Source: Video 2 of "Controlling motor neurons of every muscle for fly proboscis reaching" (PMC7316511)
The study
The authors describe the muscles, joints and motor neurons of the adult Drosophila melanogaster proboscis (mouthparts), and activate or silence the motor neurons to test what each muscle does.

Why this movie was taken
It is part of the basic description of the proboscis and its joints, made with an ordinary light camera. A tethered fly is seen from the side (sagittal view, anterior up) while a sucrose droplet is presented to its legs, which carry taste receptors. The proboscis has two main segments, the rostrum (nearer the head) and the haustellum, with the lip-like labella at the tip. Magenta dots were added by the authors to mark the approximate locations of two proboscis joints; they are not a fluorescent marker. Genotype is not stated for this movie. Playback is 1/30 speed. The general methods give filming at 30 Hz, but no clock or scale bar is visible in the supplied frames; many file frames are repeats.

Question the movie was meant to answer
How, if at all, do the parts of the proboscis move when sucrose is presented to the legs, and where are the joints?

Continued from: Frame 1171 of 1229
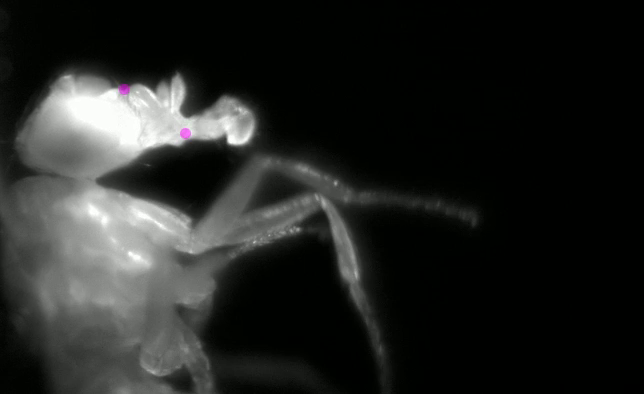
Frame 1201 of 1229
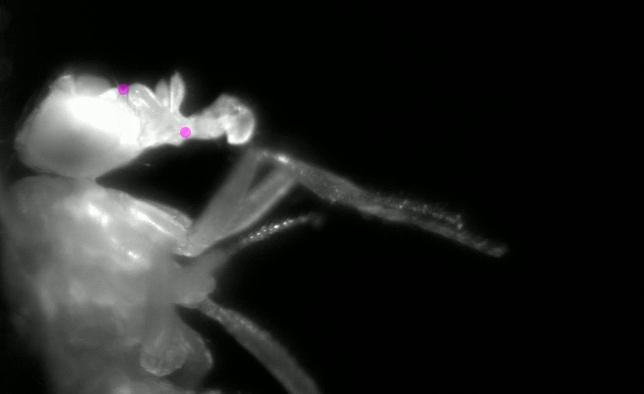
The fly holds its proboscis extended while its legs keep moving, so the mouthpart posture does not follow the leg movements. Both joint marks shift by about a pixel at most, the maxillary palp keeps its place on the rostrum, and the stalk and labella do not swing. Muscle 9 and the haustellum extensors are probably still holding both segments out, with joint stiffness a possible contributor.

The foreleg that had swept its tibia and tarsus posteriorly now swings them back outward beside its partner, and both tarsi stretch into empty air. A more posterior leg, probably a midleg, also reaches outward. This return stroke fits continued searching for the lost sugar, although struggling against the tether could look similar.

One foreleg knee comes close beneath the labella again without displacing them, further weakening leg pressure as an explanation for the hold. Retraction has not begun, and lip spreading remains unproven.

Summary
The fly's proboscis is a jointed feeding limb: the rostrum swings on the head, and the haustellum, tipped by the labella, hinges on the rostrum. In other work, sucrose on the legs evokes a stereotyped sequence of rostrum lifting, haustellum extension, labella extension and, often, labella spreading (PMC5315463). If filmed at 30 Hz and slowed 30-fold, the movie lasts about 1.4 s and holds 41 distinct images.

The proboscis starts folded while a foreleg touches sugar. The labella begin to leave the face by frame 61 (about 0.07 s), before the second foreleg lands at frame 91. The rostrum then rotates outward in steps, and the haustellum unfolds more clearly from frames 391 to 511 (0.43–0.57 s). The haustellum folds back by frame 601 (0.67 s) and reopens by 691 (0.77 s), while the rostrum advances only a few degrees. The droplet starts to withdraw around frames 841–871 (about 0.95 s), and the last visible leg contact, by a midleg, ends between 931 and 961. Yet the haustellum opens further by 1081 (1.2 s), and the posture persists to frame 1201. Protractor and extensor drive probably sustains it, but muscles were not seen.

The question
The movie answers this partly. The proboscis extends during leg contact with the droplet by turning at two joints. The rostrum rotates outward at the head by about 40 degrees (frames 121–511), with the spacing between the marks constant to about a tenth, as expected for a rigid segment. The haustellum opens at the rostrum's far end, from acute (331) to obtuse (511), ending at very roughly 135 degrees (1201). The joints therefore lie near the authors' marks, at the head–rostrum and rostrum–haustellum boundaries.

The labella never reach the droplet, and their spreading or separate rotation is unproven. Without a water control or a clear contact onset, sugar causation and latency remain untested. The second foreleg's landing is ruled out as the trigger, because movement had already begun.

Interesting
First, the haustellum refolds and reopens by roughly 15–20 degrees while the rostrum stays out (frames 571–691). This suggests separate motor control of the two joints. I am confident of the movement, but only moderately of the cause, because foreleg knees were close. In the study's other movies, the haustellum stays folded on a protracting rostrum when its extensor motor neuron is silenced, but activating the rostrum protractor's motor neuron also seems to open it partly, so some passive coupling is possible. Repeating this with the legs held away, while imaging haustellum motor neuron or muscle activity, would test it.

Second, the haustellum opens further after the last visible leg contact (frames 961–1081) and stays open once the knees move clear (1171). A persistent feeding command or sugar residue on the tarsi could explain this. I am confident that it opened, less so of why. Rinsing the tarsi, or switching sugar neurons off optogenetically at a set time, would separate these.

Third, the rostrum advances in steps with pauses (frames 211–451) that do not follow visible foreleg contact: it pauses with both forelegs on the droplet (241) and advances with both off (151–181). Motor drive may be pulsed, but one trial and hidden contacts keep my confidence low. Fast filming with contact sensing and motor neuron recording would test it.

